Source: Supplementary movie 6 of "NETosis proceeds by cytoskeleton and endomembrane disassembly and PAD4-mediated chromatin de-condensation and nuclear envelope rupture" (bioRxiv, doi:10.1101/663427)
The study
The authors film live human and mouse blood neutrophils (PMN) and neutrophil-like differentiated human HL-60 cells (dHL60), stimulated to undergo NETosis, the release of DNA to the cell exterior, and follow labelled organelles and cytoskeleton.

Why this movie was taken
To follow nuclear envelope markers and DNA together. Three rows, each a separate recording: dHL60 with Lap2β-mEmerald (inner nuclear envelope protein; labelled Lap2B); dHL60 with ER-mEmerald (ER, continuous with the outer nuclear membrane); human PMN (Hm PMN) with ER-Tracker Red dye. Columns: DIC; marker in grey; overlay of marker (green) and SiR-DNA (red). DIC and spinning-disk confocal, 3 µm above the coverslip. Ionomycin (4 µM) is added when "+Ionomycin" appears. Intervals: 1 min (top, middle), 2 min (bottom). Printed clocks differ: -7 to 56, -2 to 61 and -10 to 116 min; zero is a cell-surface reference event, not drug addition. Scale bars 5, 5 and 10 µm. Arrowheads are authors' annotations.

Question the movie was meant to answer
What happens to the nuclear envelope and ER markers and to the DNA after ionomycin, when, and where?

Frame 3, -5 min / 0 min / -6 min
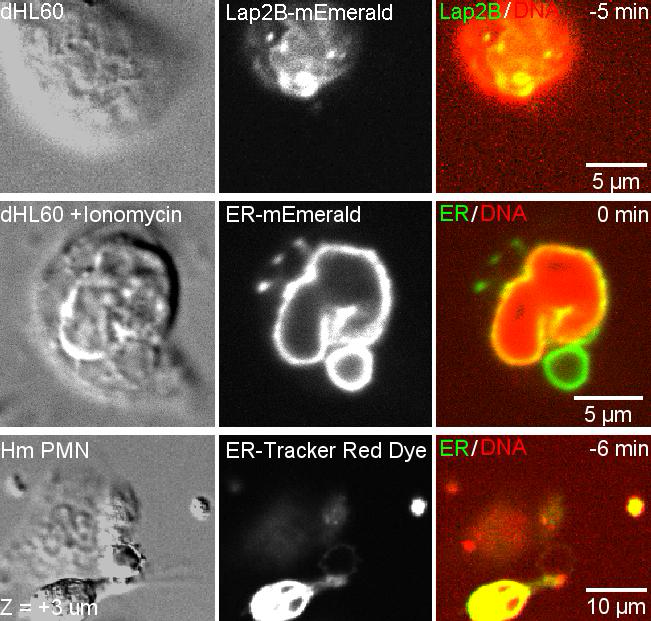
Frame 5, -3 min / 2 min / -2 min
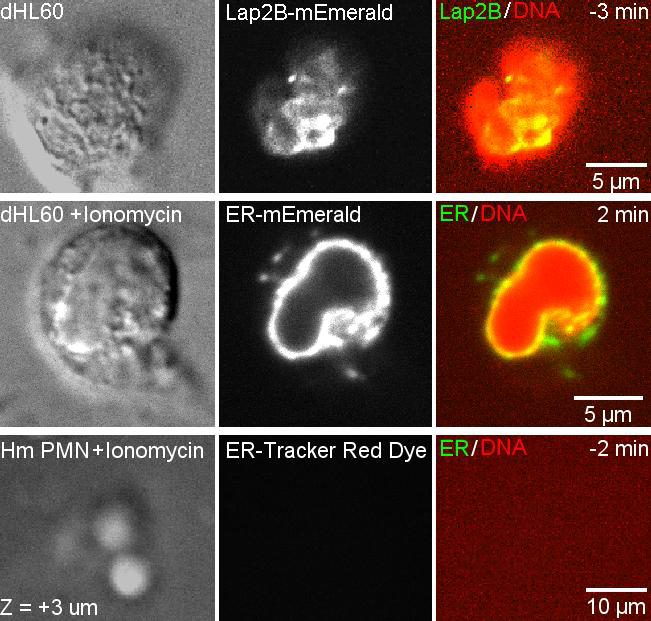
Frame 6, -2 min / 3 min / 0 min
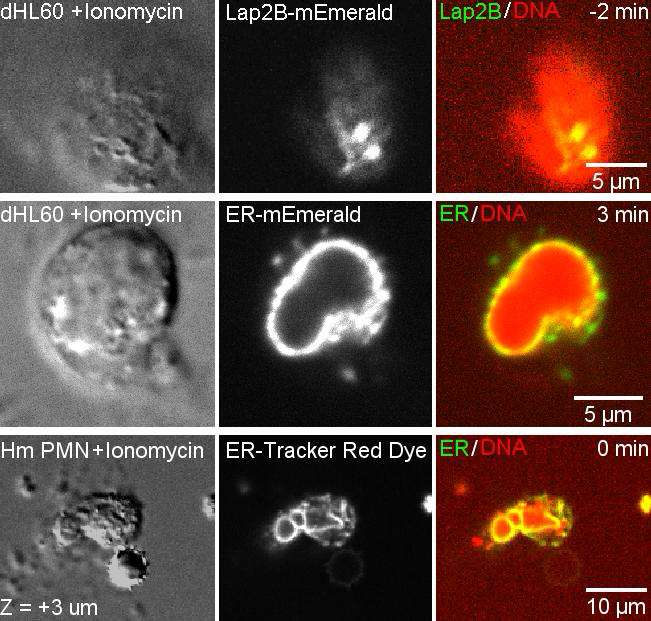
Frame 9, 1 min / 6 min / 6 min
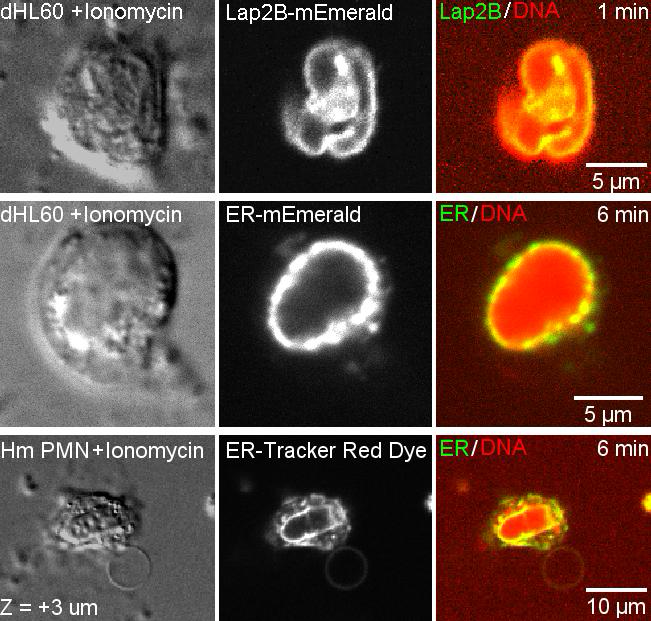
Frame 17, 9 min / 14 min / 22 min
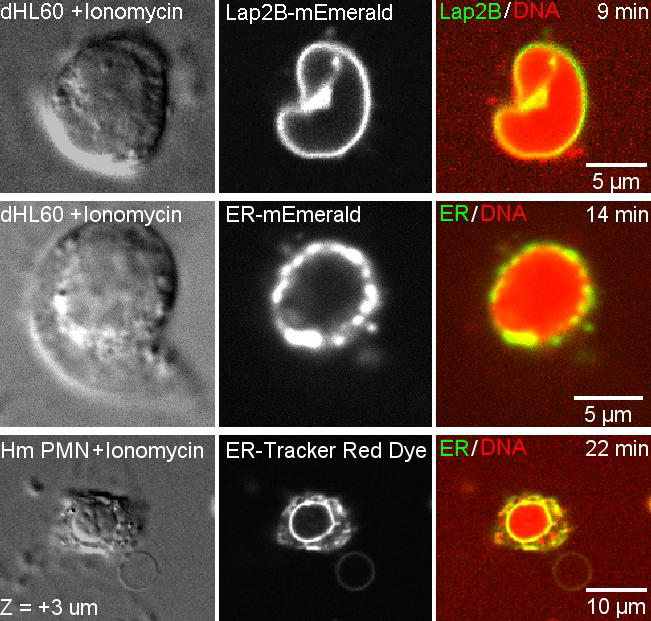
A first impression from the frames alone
The boundary between granular core and pale swollen zone collapses at the same time as the nuclear envelope opens. Frames: an organelle-poor zone opens by -1 to 0 min and stays clear of granular material through about 17 min, although ER has fragmented and the surface is swollen. Between 17 and 21 min the core boundary disappears, granular texture fills the zone, and in the same few minutes the ER rim parts and DNA spreads almost to the cell margin. Inference: free organelles should have mixed into the zone within minutes, so a gel, actin cortex or intermediate-filament cage may hold the core together and may also brace the nucleus. Its failure could trigger or permit rupture. The reverse is also possible: expanding chromatin may simply push the core outward. The notes mention the filling but not the shared failure.

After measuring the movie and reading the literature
Bursting nucleus probably shoves granules into clear zone
In one dying neutrophil-like cell, the granules ringing the nucleus jump outward in the same one-minute interval in which the nuclear envelope opens; the expanding DNA probably pushes them, but this movie cannot show which moved first or whether a cage gave way.

The tests that would settle cause could not be run: one-minute frames cannot order the two events, and this cell has no granule, vimentin or actin marker. What follows is timing in one cell plus comparison with two others.

The observation is real. In the ER-mEmerald dHL60 cell a granular belt hugs the nucleus, with an organelle-poor crescent outside it from about 0 to 17 min. Between 17 and 18 min the belt steps outward, the ER rim opens and the DNA outline grows, all in one interval. Patch tracking gives sector medians of 2 to 11 px outward, against at most 1.6 px before, though match quality at the jump is modest. Texture in the zone rises 1.8-fold by frame 22.

The cage reading is not supported. The belt lies on the nuclear rim and in the lower-left sector follows it inward as the nucleus rounds, so nuclear expansion alone would move it. Same-minute coupling was found in 0 of 2 other measurable cells. In Movie 3 peripheral texture rises at the marked plasma-membrane permeabilisation, frame 46, while the DNA outline doubles only at frame 60. In Movie 4 the crescent turns granular by frames 30-34, a DNA tongue appears at frame 36, and the nucleus never bursts. After rupture granules are more fixed, not freed: correlation 0.95 versus 0.72 at one minute. The paper places loss of actin, peripheral vimentin and microtubules around clock zero, and stabilising actin did not significantly change the fraction of cells releasing DNA into the cytoplasm.

Some measurements go the other way. In both other cells texture rises before the nuclear event, as a cage failing first would predict, although a DIC contrast change at permeabilisation could do the same. In the bottom sector of the main cell granules lead the DNA. Granules here stay slow and unmixed for 17 min. Early jasplakinolide blocks NETosis in PMA-treated neutrophils. I therefore lower passive displacement by expanding chromatin to about 65% and give the cage about 12%.

Displacement as DNA expands is seen in this cell and, by eye, in Movie 3. The force is inferred from Neubert's chromatin-swelling model, the nearest paper opened. What is left as new is a descriptive detail: the timing of a granule belt against envelope opening in one cell. Figure 2G prints this cell without comment on granules, and the authors already speculate that lamin and vimentin citrullination helps rupture. Figures 1, 4-7, S1-S5 and the supplementary PDF were not opened. A useful test is vimentin, granule marker, lamin and DNA at 5-10 s intervals.

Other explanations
1. A cage or gel holds the core and its failure triggers or permits rupture (about 12%; raised from 7% because texture rises before the nuclear event in 2 of 2 other cells). For: the zone stays clear for 17 min; belt texture correlation is 0.72 at 1 min and 0.41 at 10 min, so granules move slowly; a vimentin patch is drawn as persisting in Fig. 8; in Neubert 2018 jasplakinolide blocked PMA NETosis when present from the start. Against: actin and peripheral vimentin go early; jasplakinolide leaves the DNA-release fraction unchanged here; belt correlation is higher afterwards, 0.95 at 1 min; Movie 4's crescent fills with no burst by f80; before its leak that crescent's correlation falls to 0.03 at 10 min, so it rearranges freely (also affected by cell shape change). No shell marker in the tested cell.
2. Plasma-membrane permeabilisation as common cause (about 18% as main cause here). For: the paper reports loss of peripheral DIC contrast before nuclear rupture; peripheral texture rises at the marked PM event in Movie 3. Against: here belt patches shift 2-11 px with the DNA outline. No dye-entry marker in this cell.
3. Focus or whole-cell shift (about 5%). Sectors move unequally and background is flat, but there is one z-plane.

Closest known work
Nearest paper opened: PMC6138659 (Neubert 2018, passages read). Same: chromatin swelling ruptures the lamin B1 layer/NE and fills the cell; this phase is mainly passive and the cytoskeleton is judged unlikely to act in the final steps. Differs: human neutrophils with PMA, and the passages read do not time granule displacement. It also reports that early jasplakinolide blocks NETosis, unlike the ionomycin dHL60 data. Left as new: only the descriptive timing of a granule belt against NE opening in one cell.
PMC8899566 (abstract only): actomyosin and PKC-alpha-mediated lamin B disassembly in NE rupture; the abstract opening shown mentions no granule boundary.
PMC4471680 (abstract only): elastase degrades F-actin before moving to the nucleus.
PMC7502743 (listing only): reply on early actin disassembly.

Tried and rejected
Texture thresholding could not place the belt edge cleanly; kymographs and patch tracking were used. A cell-edge inward twitch at f21-22 was 2-3 px, within scatter; dropped. A reading that released DNA specifically locks granules (belt lag-1 0.72->0.95) was rejected: Movie 3 is already at 0.92 before the burst and Movie 4 rises to 0.80 with no burst. After the Movie 3 burst, box texture variance falls (536->275) rather than rising; DNA filling the box may explain this, untested. Uncorrected correlations have a background of about 0.58, so noise-corrected ones are used.

